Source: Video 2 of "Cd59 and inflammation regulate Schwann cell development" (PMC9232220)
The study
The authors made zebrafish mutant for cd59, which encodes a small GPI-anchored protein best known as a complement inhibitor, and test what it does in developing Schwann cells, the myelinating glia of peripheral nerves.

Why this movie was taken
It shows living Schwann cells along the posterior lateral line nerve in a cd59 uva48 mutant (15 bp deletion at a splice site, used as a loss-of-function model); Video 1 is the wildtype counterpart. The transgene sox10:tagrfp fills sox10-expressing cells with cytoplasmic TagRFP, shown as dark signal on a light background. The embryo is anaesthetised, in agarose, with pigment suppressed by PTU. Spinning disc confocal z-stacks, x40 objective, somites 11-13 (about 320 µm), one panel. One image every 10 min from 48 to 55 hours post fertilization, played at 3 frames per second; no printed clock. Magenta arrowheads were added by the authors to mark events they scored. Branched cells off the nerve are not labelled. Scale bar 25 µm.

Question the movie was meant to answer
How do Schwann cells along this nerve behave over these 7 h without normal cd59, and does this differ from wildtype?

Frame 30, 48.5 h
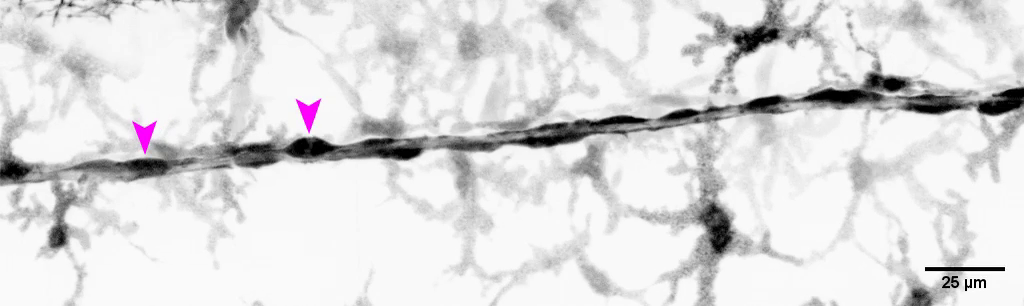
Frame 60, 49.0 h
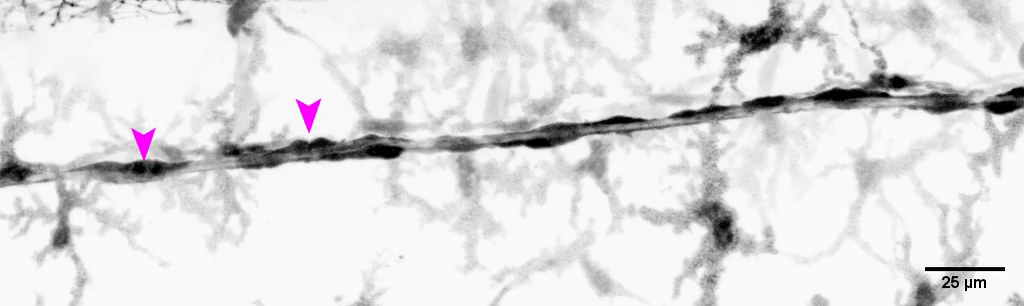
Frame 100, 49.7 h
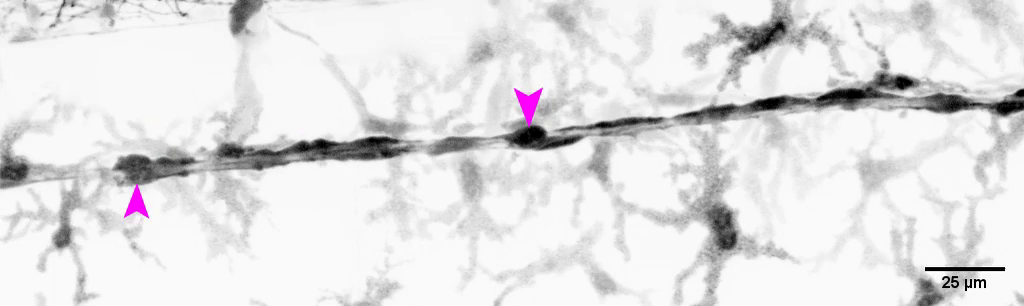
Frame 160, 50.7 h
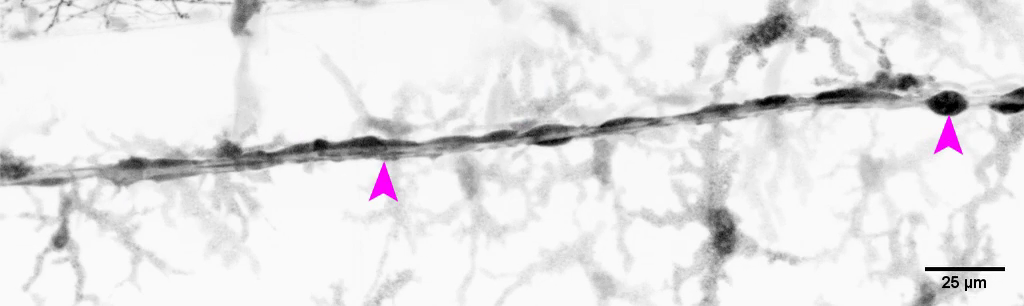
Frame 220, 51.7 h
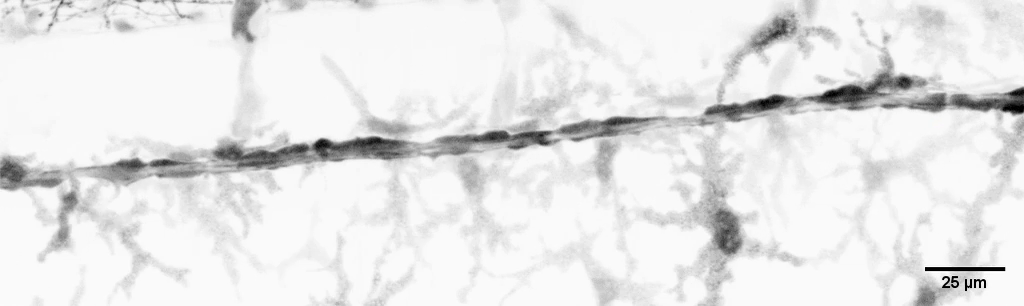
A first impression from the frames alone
High frequency of Schwann cell mitosis over 7 h without normal cd59. Frames show eight divisions with daughters or a furrow, plus four probable ones, on about 320 µm of nerve. No Schwann cell visibly fragments. My earlier comparison found one division in the wildtype movie. From established knowledge, axonal ErbB signalling drives proliferation at this age and Cd59 limits complement membrane attack. Inference: Cd59 may restrain developmental proliferation, perhaps by limiting sublytic complement signalling. The pair is one animal each, and the later 54-75 h movies carry similar numbers of flagged events, so the excess could be transient or fish-to-fish variation.

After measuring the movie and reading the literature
Nerve glia divide more often without cd59
Along one stretch of nerve over seven hours, twelve glial cells were marked as dividing in a zebrafish lacking normal cd59 against one in a normal fish, which is the paper's own published result shown with an unusually contrasting pair of animals.

The count first: 12 marked divisions in one cd59 mutant fish, 1 in one wildtype fish, on about 320 µm of nerve from 48 to 55 h. Eleven of the twelve, and the wildtype one, are convincing by eye; the twelfth is cut by the frame edge. Each is a thin glial cell that rounds up, clears or bands at its centre and usually settles as two neighbours. Straightened strips showed no unmarked division and no fragmenting Schwann cell. The reader's observation stands, for these two fish.

It is the paper's own result. Fig. 4H plots it across fish, 0.6 against 1.7 mitoses per 100 µm, with EdU in agreement, and the text cites these movies. The complement idea is there too, with more membrane attack complexes on mutant Schwann cells and less EdU under dexamethasone.

Three tests matter to the causal claim, and none is met here. Division per starting cell could not be measured: my cell-body counter found about 16 in both movies and did not rise after 12 divisions, so it does not resolve the cells. I found no cd59 rescue in the text I read. Direct blockade of the attack complex was not possible for the authors, who leave sublytic action and other steroid effects open. Dexamethasone lowered wildtype EdU as well.

Evidence against a strong per-cell effect should be plain. Mutants hold 15.0 cells per 100 µm at 48 h against 8.6. From published means, four rough per-cell ratios are 1.62, 1.35, 1.16 and 1.30, and only the 1.35 has an interval above 1. In Fig. 7D the plotted wildtype mean looks higher than its caption, which would bring the last to about 1. Wildtype counts at 48 h also differ between experiments, 8.6 and 5.7. The movies also exaggerate: twelve events match the top mutant dot or more, one event is near the bottom of wildtype, and the means equal about five and two.

Later the excess vanishes: about 19 marked events each from 54 to 75 h, as Fig. 4I says. Published counts suggest the surplus is mostly in place by 48 h and then flat, with normal crest and ganglion counts at 24 h. That points to 24-48 h, an inference no movie covers.

Verdict: real, already reported and explained. More divisions per length without cd59 is well supported; more per cell, and by complement, is untested in these movies.

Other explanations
1. Crowding only, equal division per cell. For: mutants have 1.62 times as many cells at 36 h and 1.74 times at 48 h; three of four per-cell ratios include 1. Against: EdU per 55 h cell is 1.35 and excludes 1; and crowding itself must have come from earlier excess division or arrival. About 40% as the account of this 7 h window.
2. Choice of fish. For: 12:1 far exceeds the group mean ratio of about 2.8; the means equal about 5.4 and 1.9 events per 320 µm. The top mutant dot reads about 3.4 (11 events), and wildtype dots near 0.3 (one event) are at the low end, above one dot at zero. Against: group means differ. About 90% for the size of the contrast, 5% as the whole cause.
3. Shift in time. For: mitoses equal at 54-75 h (4.1 each; about 19 tracks each); excess 6.4, 6.1, 6.3, 6.9 cells per 100 µm at 48, 55, 72 h and 7 d. Against: a pure shift should let wildtype catch up, and it does not by 7 d. About 15% as sole cause.
4. Missed wildtype events or arrow artefact. Against: no unmarked events seen in strips, though not blind. About 5%.
5. Dying cells taken for mitoses. Against: paired daughters; AO and TUNEL unchanged. About 1%.

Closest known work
Nearest, opened: PMC9232220, the source paper. Same movie, count, explanation and complement proposal. Nothing in the reader's finding is left as new; what I add is a rough per-cell reading and the note that the video pair is near the extremes of its groups. 
Opened at glia passages: PMC6530392, review of C5b-9 in cancer: cites Rus 1996 for sublytic complement inducing cell cycle in oligodendrocytes; no cd59 mutant, no living nerve. 
Not opened, abstracts only: PMC8102557 (sublytic C5b-9 drives mesangial cell proliferation), PMC3957165 (ErbB in post-migratory lateral-line Schwann cells), PMC10594684 (complement regulators in mature nerve). 
The source cites Dashiell 2000 and Hila 2001 for sublytic complement stimulating Schwann cell proliferation in vitro; a search did not find Dashiell and neither was read.

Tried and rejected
Cell-body counting in strips was tried to get division per starting cell and failed: about 16 in both movies, no rise after 12 divisions, against published densities that predict about 48 and 28 cells. First crops of A-F missed the nerve, redone in a check. The ink and band detectors gave strong false peaks in wildtype. An exact test of 12 against 1 (p=0.003, or 0.04 weighted by published density) was set aside, as one fish per genotype cannot test genotype. The dexamethasone-control per-cell ratio went against a clear per-cell rise. The long arrow tracks in Videos 3 and 4 may be annotation carry-over or may join events; not resolved.

